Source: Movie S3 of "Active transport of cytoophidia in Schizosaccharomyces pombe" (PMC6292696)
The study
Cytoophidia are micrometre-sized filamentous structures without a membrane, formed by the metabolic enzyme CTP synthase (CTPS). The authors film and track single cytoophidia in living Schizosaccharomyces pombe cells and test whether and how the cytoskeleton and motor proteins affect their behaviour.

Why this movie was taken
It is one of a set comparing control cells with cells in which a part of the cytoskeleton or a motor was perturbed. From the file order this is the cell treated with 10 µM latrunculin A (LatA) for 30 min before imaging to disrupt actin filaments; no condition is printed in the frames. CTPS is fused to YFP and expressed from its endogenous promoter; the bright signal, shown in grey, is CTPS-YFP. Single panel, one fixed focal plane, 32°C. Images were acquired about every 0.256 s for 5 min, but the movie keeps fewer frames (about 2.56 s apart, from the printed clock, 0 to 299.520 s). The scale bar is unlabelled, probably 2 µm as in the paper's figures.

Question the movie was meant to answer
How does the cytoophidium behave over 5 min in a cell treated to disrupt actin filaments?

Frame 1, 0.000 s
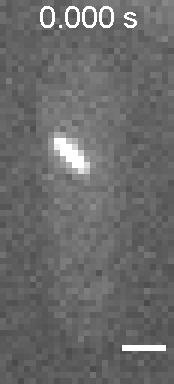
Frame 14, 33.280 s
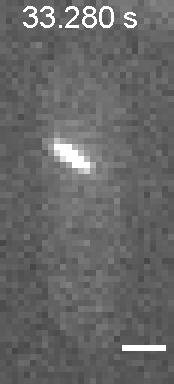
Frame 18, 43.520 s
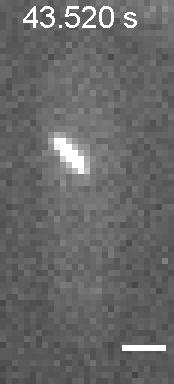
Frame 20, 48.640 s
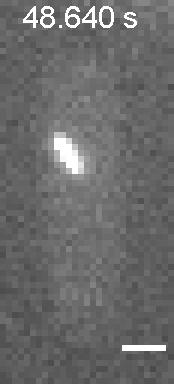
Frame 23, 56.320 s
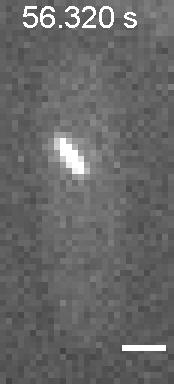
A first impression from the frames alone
Turning continues without travel: the bundle reorients by about 50° but makes no run along the cell. Frames: over 5 min the bundle pivots repeatedly, ranging from about 30° to nearly perpendicular to the cell's long axis. Its centre wanders only about 0.6-0.7 µm along the cell (if the bar is 2 µm), and the outline of the cell does not move with it. My summary recorded longer travel in the companion control and after microtubule disruption, and little travel without Myo52. Inference: actin and a type V myosin may supply long-range transport, while local turning and short-term integrity of the bundle do not need dynamic actin. This is one cell, the treatment is inferred from file order, and actin is unlabelled.

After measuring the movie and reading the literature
Enzyme filament stops travelling but keeps turning
In the one filmed yeast cell whose actin filaments had been dissolved, a rod of the enzyme CTP synthase no longer travelled along the cell but kept turning slowly, by about as much as passive jostling would turn a rod of that size.

Cytoophidia, rods of CTP synthase, normally make runs along the fission yeast cell. The first reader saw that in the latrunculin-treated cell the rod turns by about 50° without a run. This is in the pixels, in 1 of 1 LatA cell: the angle covers 30-82° while the centre stays within 0.68 µm along the cell and 0.34 µm across it. Side walls are steady and the angle error is about 1°. A possible 0.4 µm shift of the lower tip leaves axial drift not fully excluded, but correcting for it gives 0.84 µm and still no run. The same tracker finds travel where it should: 3.8 µm in DMSO and 5.1 µm in MBC, and 1.0 µm without Myo52. Turning occurs in 4 of 4 movies.

The decisive tests of cause, ATP depletion, an inert rod and more LatA cells, cannot be run here. What can be tested is whether turning and drifting stand in the proportion of a free passive rod. In LatA they do (Dr/D 3.0, simulated 95% range about 1.0-5.6); in DMSO and MBC they do not (0.06, 0.11). In the myo52-deleted cell they do not either (0.48), although it makes no runs. So the passive account holds for 1 LatA cell only, and loss of runs is not enough to produce it. The allowed range is wide and thirds of the film vary from 1.7 to 5.1. The paper's LatA ensemble is subdiffusive (exponent 0.73), whereas this track is not (1.0). I give passive motion about 60%; residual stirring or a central tether remain.

The reader's interpretation splits. Actin and Myo52 as the transport machinery is correct but is the source paper's own conclusion, from 0 directed phases in 75 LatA tracks and 1 in 114 myo52-deleted tracks, with Lifeact loss and size matching described in its supplement. One cell without a run would prove little, since nearly half of control tracks have none. That local turning and 5-min integrity persist after LatA is seen in this one cell; length falls only from about 2.05 to 1.85 µm. Actin is not imaged in this cell.

The paper tracks centroids and does not measure rotation; it calls this movie 'motionless', though Fig. 3A shows both orientations. Seven searches found no measurement of cytoophidium rotation. Still, Brownian turning of a micrometre rod is expected, and passive mobility after actin loss is known for 40 nm particles in this yeast. Rotation is not shown to rise in LatA. The authors' 75 LatA, 114 myo52-deleted and 202 control films could show whether actin aligns the rods.

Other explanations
1. Turning driven by microtubules or other ATP-dependent stirring: about 20%. For: microtubules were not removed here; the ATP test cannot be run. Against: Dr/D lies in the passive range.
2. Bundle tethered near its middle to a large structure: about 12%. For: little displacement; ensemble subdiffusive. Against: simple tethering of one end is excluded, since the least mobile point is 0.05 µm from the centre; a central tether is not excluded, and free rotors also pivot at the centre.
3. A quiet stretch of a normal cell: about 5%. About 95 of 202 control tracks have no directed phase (Fig. 4D by eye), so one cell without a run is weak evidence. Its D is however near the LatA mean of 0.00035 and below nearly all plotted controls.
4. Artefact of drift, pixelation or focus: under 3%.
5. Actin aligns bundles with the cell and LatA frees them: compatible with the best explanation, not established. Mean angle 48° here, 5°, 8° and 21° in DMSO, MBC and myo52, one cell each. Against: of two small LatA bundles in Fig. 4A, at least one lies roughly along its cell (by eye).

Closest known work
Nearest, opened: PMC6292696 (source). Same: this cell, loss of travel, actin and Myo52 as the cause. Left as new: only the measurement of turning in 1 LatA cell and its comparison with a passive rod.
PMC10027447 (opened, passages): in S. pombe, LatA plus MBC barely changes diffusion of 40 nm particles (6-18% rise, not significant). Same: passive mobility survives loss of actin. Differs: nanoparticles, no rotation.
PMC4232767 (opened, passages): cytoophidia in S. pombe move within part of the cytoplasm, cytoskeletal basis left open; no rotation in the passages returned.
PMC7614090 (search abstract only): rotational and translational rheology in MCF-7 cytoplasm comparable. PMC5638882 (search abstract only): rotation and translation of nanorod cargo in live cells.
Seven searches returned no measurement of cytoophidium rotation; the searches match titles and abstracts only.

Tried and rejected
Withdrawn from the first draft: the claim that the motor is shown to pull along the rod's own axis (confounded with the cell axis), and the claim that loss of runs in general leaves a passive rod (myo52-deleted fails).
Rejected: cell rotation as the cause (side walls); directed turning in the last 50 s (P = 0.10); swivelling on one end; coupling of turning to drift (correlations 0.02 and 0.16); higher rotation in LatA than in control (errors overlap).
Failed tests: block-correlation drift check hit its search limit; upper tip fit failed; first tracking script had a syntax error.

